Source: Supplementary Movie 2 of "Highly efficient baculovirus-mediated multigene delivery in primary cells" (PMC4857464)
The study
The authors build a baculovirus-based vector system, MultiPrime, to deliver several genes at once into mammalian cells, and test it in various cell types and applications, including intracellular sensors.

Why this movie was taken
To follow growth factor trafficking in transduced cells. PAE (porcine aortic endothelial) cells stably expressing VEGFR2 and neuropilin-1 were transduced with one virus encoding mCitrine-RAB5 (early endosomes), mTFP1-RAB7 (late endosomes) and mCherry-RAB11A (recycling endosomes). Forty hours later they were stimulated with NT647-labelled VEGF-A165a and monitored for 150 min. Display colours: VEGF red in all panels; RAB5 cyan (left), RAB7 green (middle), RAB11 blue (right). Top row: original fluorescence images of the same field; bottom row: the same after Squassh segmentation into objects. Far right: a graph of the percentage of VEGF colocalizing with each RAB; the full curves are drawn throughout and a dashed vertical line marks the current time. 217 frames, roughly 40 s apart if evenly spaced. Scale bar 10 µm.

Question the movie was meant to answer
After stimulation, to what extent does VEGF colocalize with each of the three RAB-labelled compartments, and how does this change over time?

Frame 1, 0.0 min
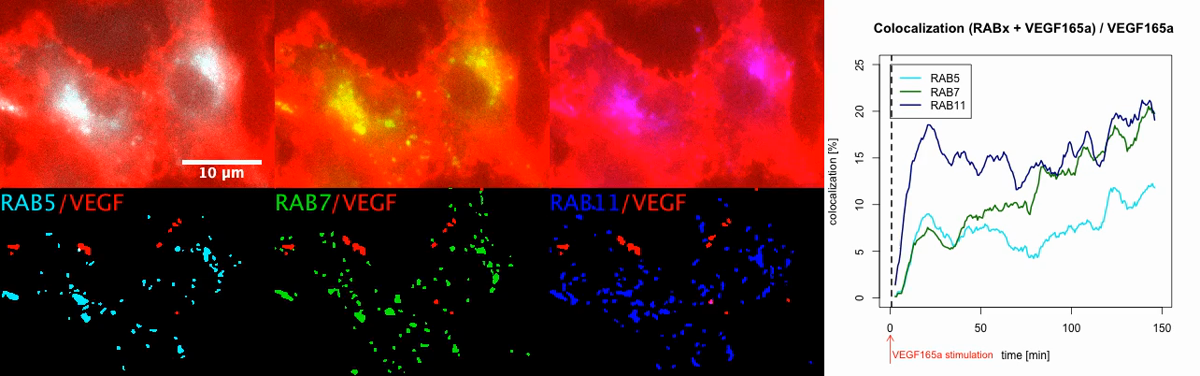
These endothelial cells are at the start of VEGF uptake, with ligand mostly still at their surface. VEGF-A165a can bind VEGFR2 and its co-receptor neuropilin-1 together, and in other endothelial work the complex is internalised into RAB5 early endosomes. From there it can be retained in compartments maturing toward RAB7, which lead to lysosomal degradation, or return to the membrane through RAB11 recycling endosomes, a route neuropilin-1 is known to favour [PMC3774154]. The experiment asks how labelled ligand divides among these compartments over time.

VEGF spreads broadly over the cells and outlines their ragged margins, as expected for ligand on surface receptors, but the cell-free gaps also glow strongly, so free dye contributes much of it. Segmentation finds only a few VEGF objects, mostly near cell edges; these could be surface clusters or first uptake sites. The endosomal system is already in place: all three RABs concentrate beside the nuclei, with RAB7 and RAB11 objects also scattered outward. The mixed colour there is not evidence of delivery, because diffuse VEGF signal overlies the RABs. The segmented objects are almost entirely separate, so no delivery is detected yet, although the haze, already saturating over more than a quarter of the field, would hide early endosomal ligand.

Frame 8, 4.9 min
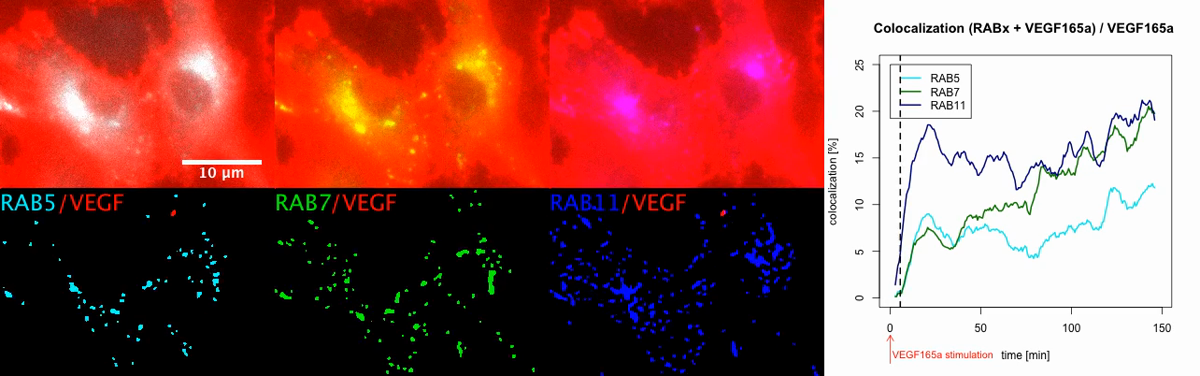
The cells are still loading ligand at their surface, and no VEGF can yet be seen entering the endosomal system. The diffuse VEGF signal strengthens over both cells, consistent with more ligand reaching and binding VEGFR2 and neuropilin-1, but it rises in the cell-free gaps too, so free dye adds to it. The VEGF clusters along the free cell edge dwindle to a single segmented object, flickering in number on the way, and none can be followed inward. That weakens the earlier idea that they were first uptake sites; probably they lost contrast as the haze came to saturate about half the field.

The plotted RAB11 overlap reaches 4–5% while RAB5 and RAB7 stay below 1%, but this should not be read as first delivery. The curves begin only at about 3 min and look averaged over several minutes, and these frames hold almost no VEGF objects to support the climb. Edge VEGF objects do briefly touch RAB11 structures, including the one left now. Segmented RAB11 also covers about 40% more area than at the start while its raw signal stays level, which by itself makes chance contact more likely. The RAB pools stay clustered beside the nuclei, without obvious reorganisation.

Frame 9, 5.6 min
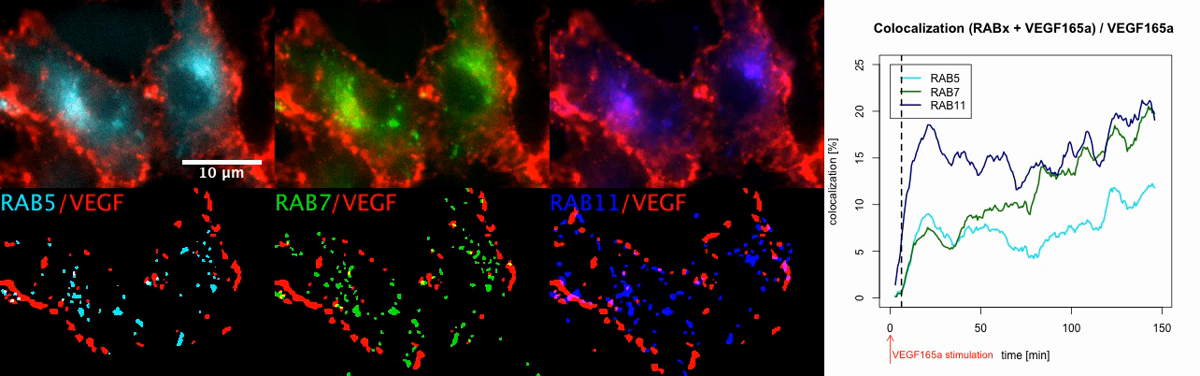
The receptor-bearing surface now shows where ligand has accumulated: VEGF forms dense patches along the cell margins and cell–cell borders, with smaller clusters further in, including one beside the right-hand cell's nucleus. The diffuse haze over the cells and the gaps vanishes in a single frame, too abruptly for uptake. Probably unbound ligand was washed away, or focus or display scaling was reset, unmasking clusters that had already formed. The earlier notes therefore probably credited too much of the rising haze to receptor-bound ligand.

Most VEGF objects still lie apart from the RABs. In this frame roughly 13% of the segmented VEGF area lies on RAB11, mainly at the outer margins, against about 4–6% on RAB5 or RAB7; the plotted RAB11 value of 5–6% is lower because the curve blends in the ligand-poor frames before. This RAB11 contact is present the moment the patches become visible, so it did not build up stepwise in view. RAB11 objects also cover far more of the cell, and each overlap is only about twice what chance placement gives. Peripheral RAB11 endosomes may be meeting ligand early, but endosomes lying just beneath surface-bound VEGF would look the same. The perinuclear RAB pools remain largely free of segmented VEGF, so bulk delivery inward has not yet happened.

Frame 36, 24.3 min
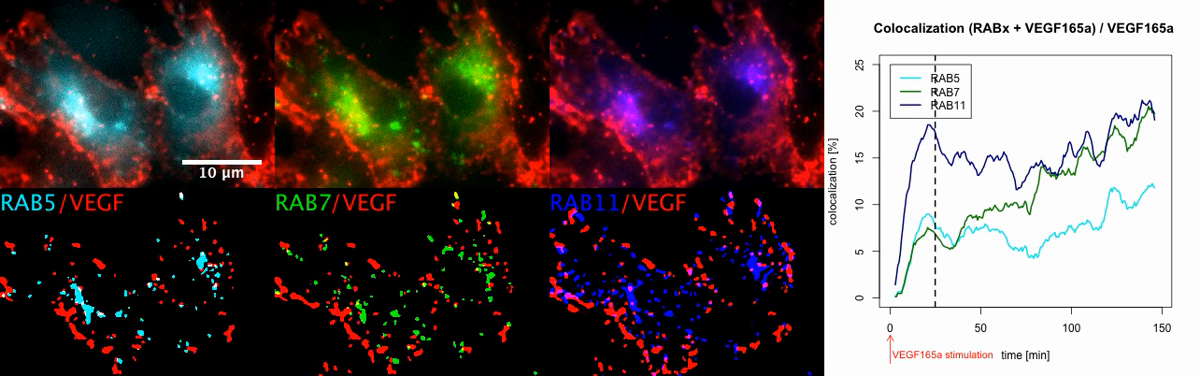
The cells are now internalising VEGF, and the first wave of ligand is reaching their endosomes. The marginal patches break into shorter pieces, small VEGF spots multiply, and segmented VEGF around the perinuclear RAB pools roughly triples in area by about 20 min. This inward spread makes real delivery more likely than surface overlap alone.

RAB11 overlap climbs steeply to about 18% near 21 min, while RAB5 and RAB7 reach only about 9% and 7%; all three have just begun to dip. The RAB11 lead fits neuropilin-1 steering VEGFR2 complexes into recycling, as known from other endothelial work [PMC3774154], but about three quarters of the RAB11-overlapping ligand lies outside the perinuclear pools, some of it still along the margins. Segmented RAB11 also expands by about 40% while its raw signal hardly rises, so chance contact alone would account for roughly half of its share. The lead is therefore smaller than it looks, and overlap cannot show ligand returning to the surface. RAB7 rises almost alongside RAB5, without the clear lag expected of stepwise maturation; probably cargo enters asynchronously or the compartments share membranes. RAB5 objects also become larger beside the nuclei, perhaps by endosome clustering or fusion. Much VEGF remains at the margins.

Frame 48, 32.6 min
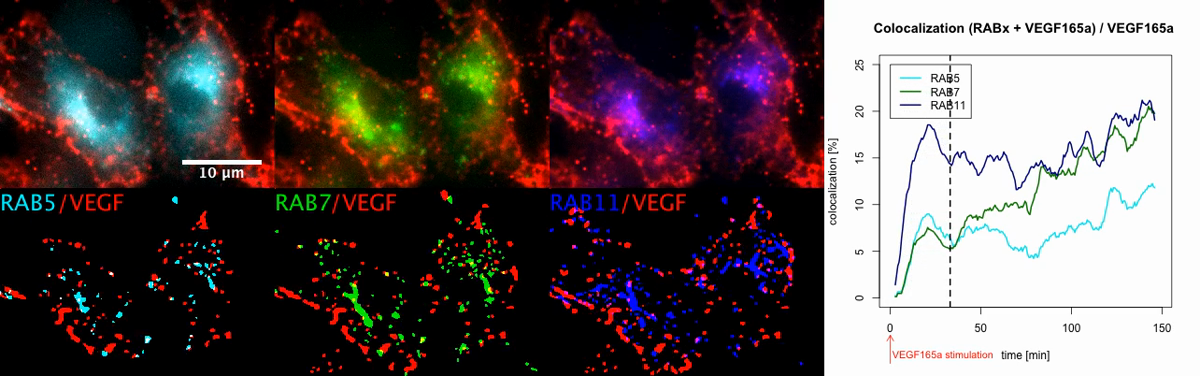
The first wave of ligand entry eases, and the share of VEGF in all three labelled compartments falls. Segmented VEGF around the perinuclear pools stops growing. From the values at 24 min, RAB11 overlap drops from nearly 18% to 14–15%, RAB5 from 8% to 6% and RAB7 from 7% to just above 5%. RAB7 does not gain as RAB5 falls, so simple maturation from one to the other cannot explain the dip. VEGF spots become more numerous, but the total segmented ligand does not grow, so dilution by new objects is not the cause. Some ligand may be leaving for the surface or for unlabelled endosomes; weaker detection is an alternative for RAB5 and RAB7, whose segmented areas shrink slightly.

RAB11 still holds the largest share. Its overlap with VEGF along the outer margin thins toward the end, while small overlaps persist at the perinuclear pool. Much VEGF stays at cell edges and borders. RAB7 objects merge into an elongated perinuclear structure, mainly in the latest frame, so this may be crowding rather than fusion. RAB5 objects beside the nuclei grow and shrink repeatedly, weakening the earlier suggestion of RAB5 endosome fusion.

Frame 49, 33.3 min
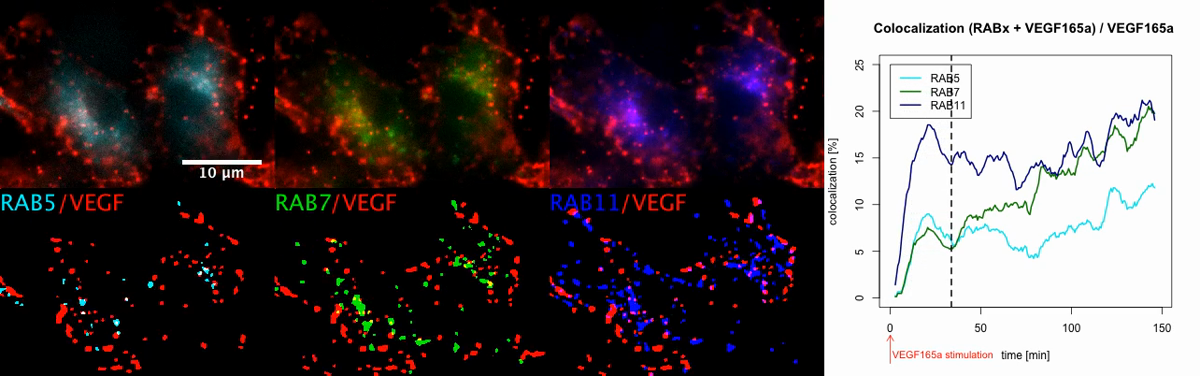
The cells probably did not reorganise their endosomes in these 40 seconds; the view of them became sharper but also much dimmer. RAB5 and RAB7 each lose about 60% of their signal beside both nuclei and VEGF nearly half, whereas RAB11 loses only about a fifth. RAB7's elongated perinuclear structure and RAB11's connected network break into separate pieces. Such simultaneous change in independently labelled compartments and in surface ligand points to refocusing, probably with light-induced loss of fluorescence, rather than RABs leaving their membranes or endosomes dividing. The RAB7 structure noted last time was therefore probably crowded endosomes blurred together, not fusion, and gradual defocus may have contributed to the preceding dip in overlap.

In the clearer view, ligand sits as distinct small VEGF spots around and among the perinuclear RAB pools of both cells, supporting genuine uptake, although some could lie on the membrane above or below. Much remains at the margins. Fewer than half as many RAB5 objects are now segmented, and the VEGF overlapping RAB5 falls with them. The plotted shares stay smooth only because they average neighbouring minutes, so this step cannot be used to judge transfer between compartments.

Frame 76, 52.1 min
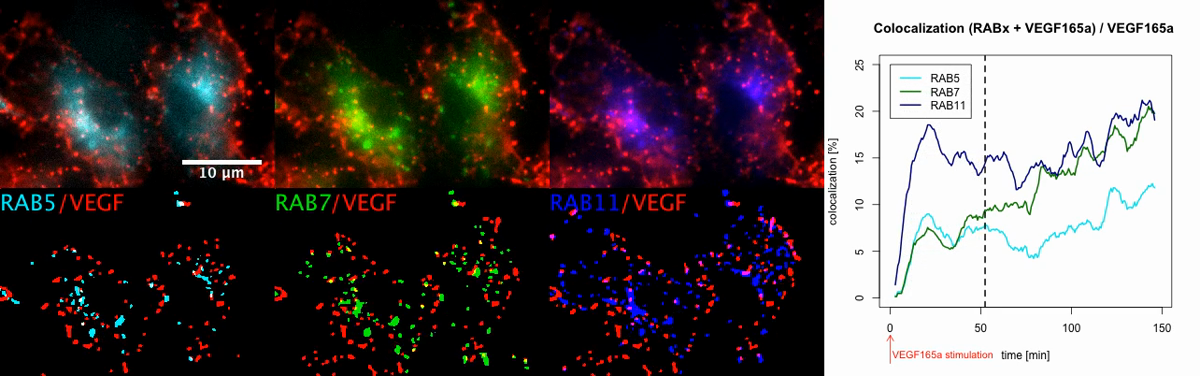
The cells are probably placing more of their VEGF in RAB7-positive late endosomes. The RAB7 share climbs from about 5% to nearly 9% by 45 min, then rises only slightly. RAB5 recovers only to about 7–8%, so RAB7 passes it from about 37 min. This ordering fits cargo maturing from early to late endosomes better than the parallel first wave did, but no single endosome is seen converting. RAB11 fluctuates around 13–16% and still leads, so recycling compartments keep their share.

Part of the RAB7 climb is not transport. RAB7 and RAB5 brighten gradually over about 8 min after the abrupt dimming, RAB7 regaining nearly 90% of its earlier signal and RAB5 about 65%. Such slow return fits fluorescent proteins leaving a reversible dark state, as known for GFP-type proteins [PMC4169462], better than a display change, though refocusing may add. Total segmented VEGF is also about a fifth smaller than before the step, while the ligand overlapping RAB7 grows by about a quarter; both raise the share.

VEGF along the margins becomes more fragmented, and small round spots spread through both cells, some overlapping RAB7. The large RAB7 bodies beside the left nucleus stay in place and largely free of VEGF, so filling is selective. One VEGF cluster at the right cell's upper edge overlaps RAB7 persistently, and also RAB5 and RAB11 at the end, suggesting mixed or closely packed endosomes.

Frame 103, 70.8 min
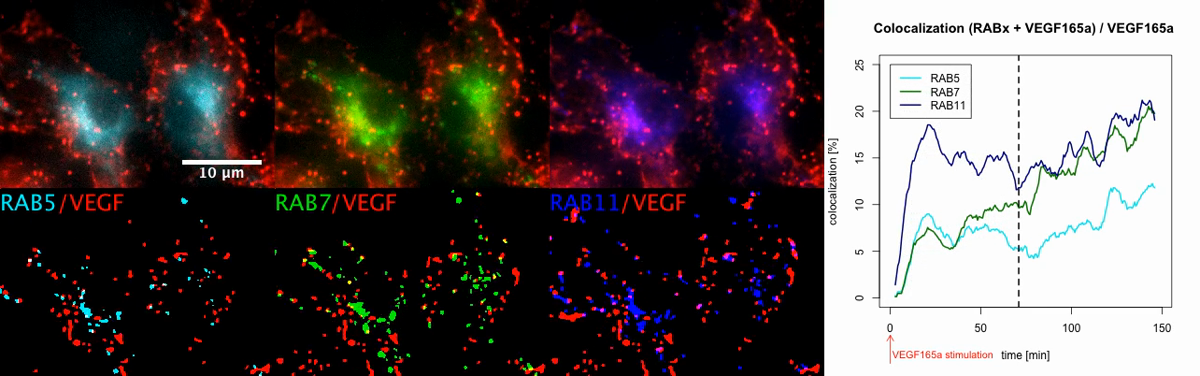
The cells now hold a shrinking share of VEGF in early and recycling endosomes, while late endosomes keep theirs. RAB5 overlap falls from about 7.5% to 5%, and RAB11 stays near 15% until about 64 min, then drops quickly to about 12%. RAB7 edges up to about 10%, nearly closing the gap. This fits ligand moving on from RAB5 and being retained on the degradative route, with some perhaps leaving RAB11 for the surface, but no transfer or return is seen.

Loss of detectable RAB11 endosomes could also explain its fall: by 68–71 min far fewer small RAB11 objects are segmented away from the perinuclear pool, and segmented RAB11 covers about a quarter less area. RAB11's raw brightness hardly changes over these minutes, so bleaching is not the reason; the endosomes may have become less distinct from the haze around them, or the segmentation threshold may have shifted. RAB11's branched perinuclear structure repeatedly joins and fragments, arguing against lasting reorganisation. VEGF remains in internal spots and at the margins. The cluster at the right cell's upper edge mostly loses its VEGF overlap, weakening the earlier mixed-endosome reading.

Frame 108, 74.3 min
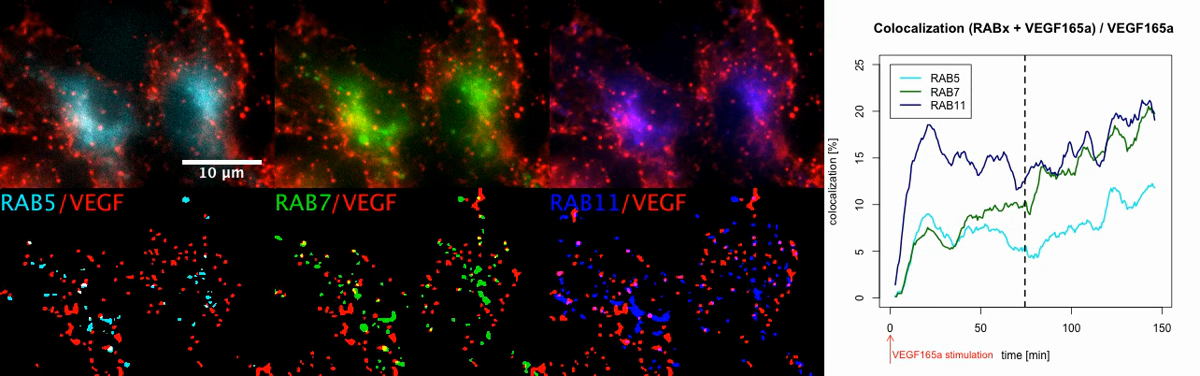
The cells seem to have reached a brief balance, with no clear net movement of VEGF between compartments. The fall in RAB11 overlap stops: its share bottoms near 11.5–12% around 71 min and edges up to about 12.5%, while RAB7 holds near 10% and RAB5 near 5%. Ligand entry into recycling endosomes may now match its exit, but these small changes could also come from detection.

Small RAB11 objects are again segmented around the right nucleus, so the earlier scarcity was probably partly lost detection rather than lasting loss of recycling endosomes. RAB7 objects there join into one large body, then separate within a couple of minutes, which fits crowded late endosomes shifting or crossing the segmentation threshold better than stable fusion. Round VEGF spots persist among the perinuclear RAB pools, many without RAB overlap, and ligand remains at the margins, so much of it still lies outside the detected compartments.

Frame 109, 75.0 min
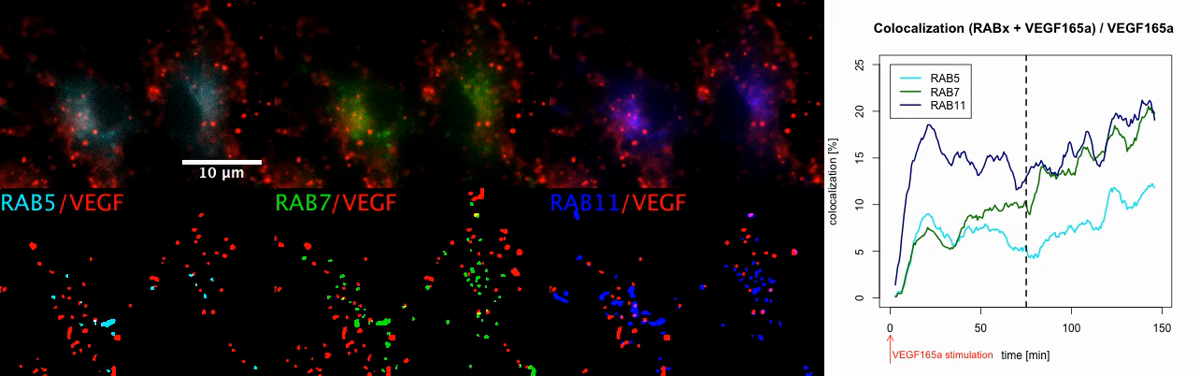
The cells probably did not move their cargo in these 40 seconds; they are seen through dimmer labels and probably a different focal plane. VEGF, RAB5 and RAB7 each lose about 60% of their signal and RAB11 more than half, and many segmented VEGF and RAB11 spots vanish at once. Ligand loss or simultaneous detachment of three RABs could not plausibly do this so fast. A focus shift alone would mostly spread the light, so light-induced loss of fluorescence, perhaps while refocusing, probably adds to it, as at 33 min.

VEGF at the thin margins blurs while a different set of spots stays sharp beside the nuclei, as expected if the focal plane now cuts through the thicker perinuclear region. Sharp ligand spots among the RAB pools there strengthen the case for internalised VEGF, and some of the spots lost may have lain at another depth, perhaps on the plasma membrane. RAB7 remains as many small bodies around the right nucleus.

The plotted shares look level, with RAB11 near 13%, RAB7 near 10% and RAB5 near 5%, but they average over the step. In this frame the overlap with RAB5 and RAB7 shrinks sharply as their objects are lost. Later shares rest on a smaller, differently sampled ligand pool and cannot be compared directly with those before.

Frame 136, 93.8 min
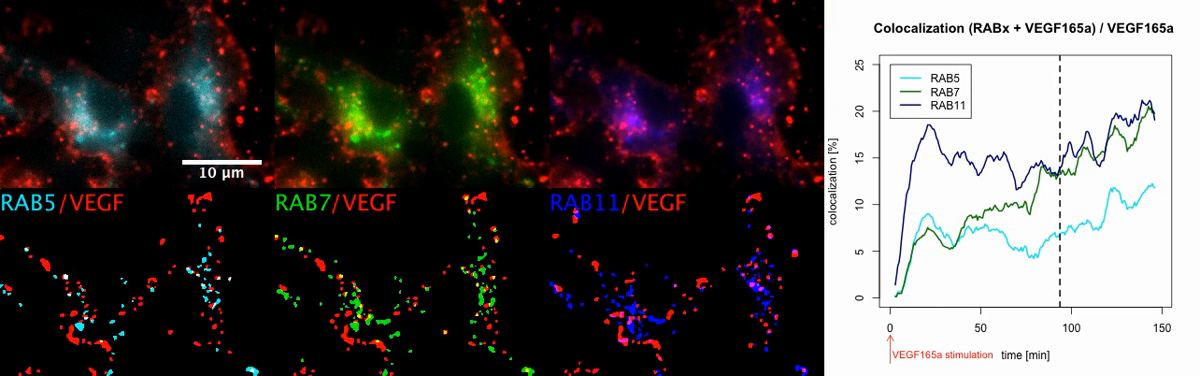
The measured share of VEGF in RAB7 late endosomes now equals that in RAB11 recycling endosomes, but this is not a clear sign that cargo moved. After dipping to about 9% near 76 min, the RAB7 share jumps to nearly 14% by 84 min, then holds at 13–14%. RAB11 peaks near 14.5% and returns to about 13%. The amount of VEGF overlapping RAB7 only returns to about what it was before the dimming at 75 min; the share is higher mainly because roughly a quarter of the segmented ligand has dropped out of the total. The amount overlapping RAB11 is about half its earlier size.

All RAB signals brighten by 78 min, but unequally: by the end RAB7 has regained about 80% of its former brightness and RAB11 only about 55%. That slow return supports light-induced fluorescence loss, and it favours RAB7 in the comparison. RAB5 bottoms near 4% and recovers to about 7%; ligand may still be entering early endosomes, but RAB5's returning signal would give the same rise.

Small VEGF spots overlap RAB7 around both nuclei and repeatedly at the right cell's outer margin, whereas the large RAB7 bodies below the left nucleus remain mostly free of ligand. Late endosomes clump beside the right nucleus around 90 min, then separate again, which fits crowding rather than fusion.

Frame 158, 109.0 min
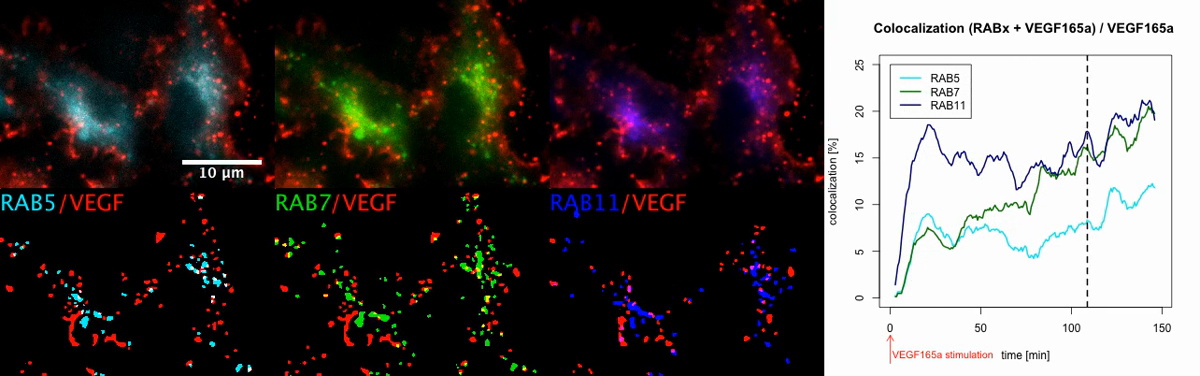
The cells are now placing more of their VEGF in both recycling and late endosomes. RAB11 overlap rises first, from about 13% to 16–17% by 98–100 min, dips to about 15%, then reaches nearly 18%. RAB7 stays near 13–14% until about 102 min, then climbs to about 16%, while RAB5 creeps from 7% to 8%. Total segmented VEGF grows over the same minutes, so a shrinking total cannot explain the gains, though VEGF is also becoming easier to detect. Joint gains fit continued uptake feeding both routes, perhaps with ligand cycling repeatedly through RAB11, rather than a switch to degradation.

Segmented RAB11 around the left nucleus is sparser by the end, yet several remaining objects overlap VEGF, so more abundant RAB11 cannot easily explain its gain. Small VEGF spots overlap RAB7 along the right cell and around the left nucleus. RAB7 bodies join beside either nucleus and separate within minutes, again suggesting crowding. The ligand-rich lower margin of the left cell persists, largely outside the labelled compartments.

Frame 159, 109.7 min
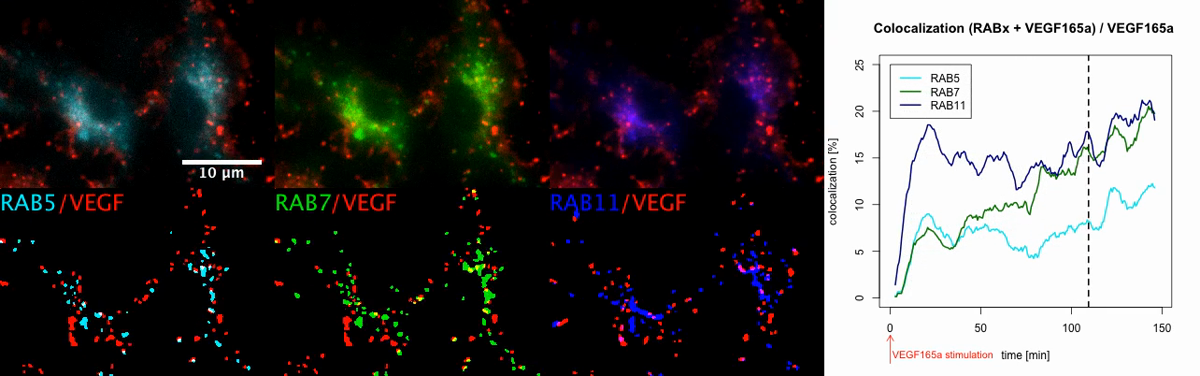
The cells probably moved little cargo in these 40 seconds; the labelled ligand itself became harder to see. VEGF signal halves, while RAB5 loses about a quarter and RAB7 and RAB11 only about 10–15%. Many sharp VEGF spots over the right cell's perinuclear RAB5 pool disappear together, the ligand patch at the left cell's lower margin breaks into separate pieces, and the cluster at the cell–cell border softens without moving. Ligand on the membrane and ligand in the interior would not plausibly be lost together this fast through recycling or degradation. Light-induced loss of the VEGF dye, probably with some refocusing, is likelier. Some of the lost spots may lie at another depth, perhaps on the membrane above or below the RAB pool.

RAB11 objects beside the left nucleus become more numerous again while their visible overlap with VEGF shrinks. The sparse RAB11 I relied on last time was therefore probably partly a detection effect, which weakens the case for a real recycling gain. The frame-to-frame shares change no more than their usual flicker, and the plotted averages stay near 17–18% for RAB11, 16% for RAB7 and 8% for RAB5, so this step shows no clear transfer between compartments.

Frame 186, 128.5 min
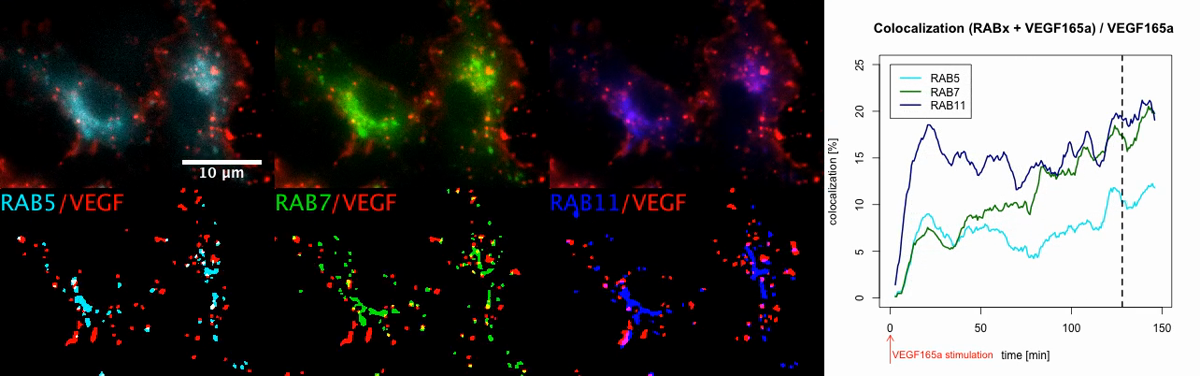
The left cell pulls in its lower edge while both cells come to hold more of their detected VEGF in all three compartments. By about 115 min RAB11 overlap falls from 17–18% to 14% and RAB7 from 16% to about 15%. Both then rise, RAB11 to 19–20% and RAB7 to about 18% before easing slightly. RAB5 gains most for its size, from 7–8% to nearly 12% by 123 min, then slips to about 10%. A late RAB5 rise fits ligand still entering, or re-entering after recycling, while RAB7 accumulates older cargo.

At the left cell's lower margin, the ragged ligand-rich edge withdraws toward the nucleus around 119–122 min and leaves a VEGF-coated strand stretching to the neighbouring cell, probably a retraction fibre. Part of the ligand lost from that margin therefore reflects a change in cell shape, not uptake. The right cell gains about as much segmented VEGF as the left loses, so the total barely changes and cannot by itself raise all three shares.

VEGF gathers in larger, brighter bodies beside the right nucleus, several overlapping the RABs, probably as ligand-filled endosomes cluster or fuse. Segmented RAB7 there does not expand, so RAB7 area does not explain its gain. Crowding could still raise all three overlaps together, and RAB11 overlap persisting at the left cell's margin may still be surface ligand.

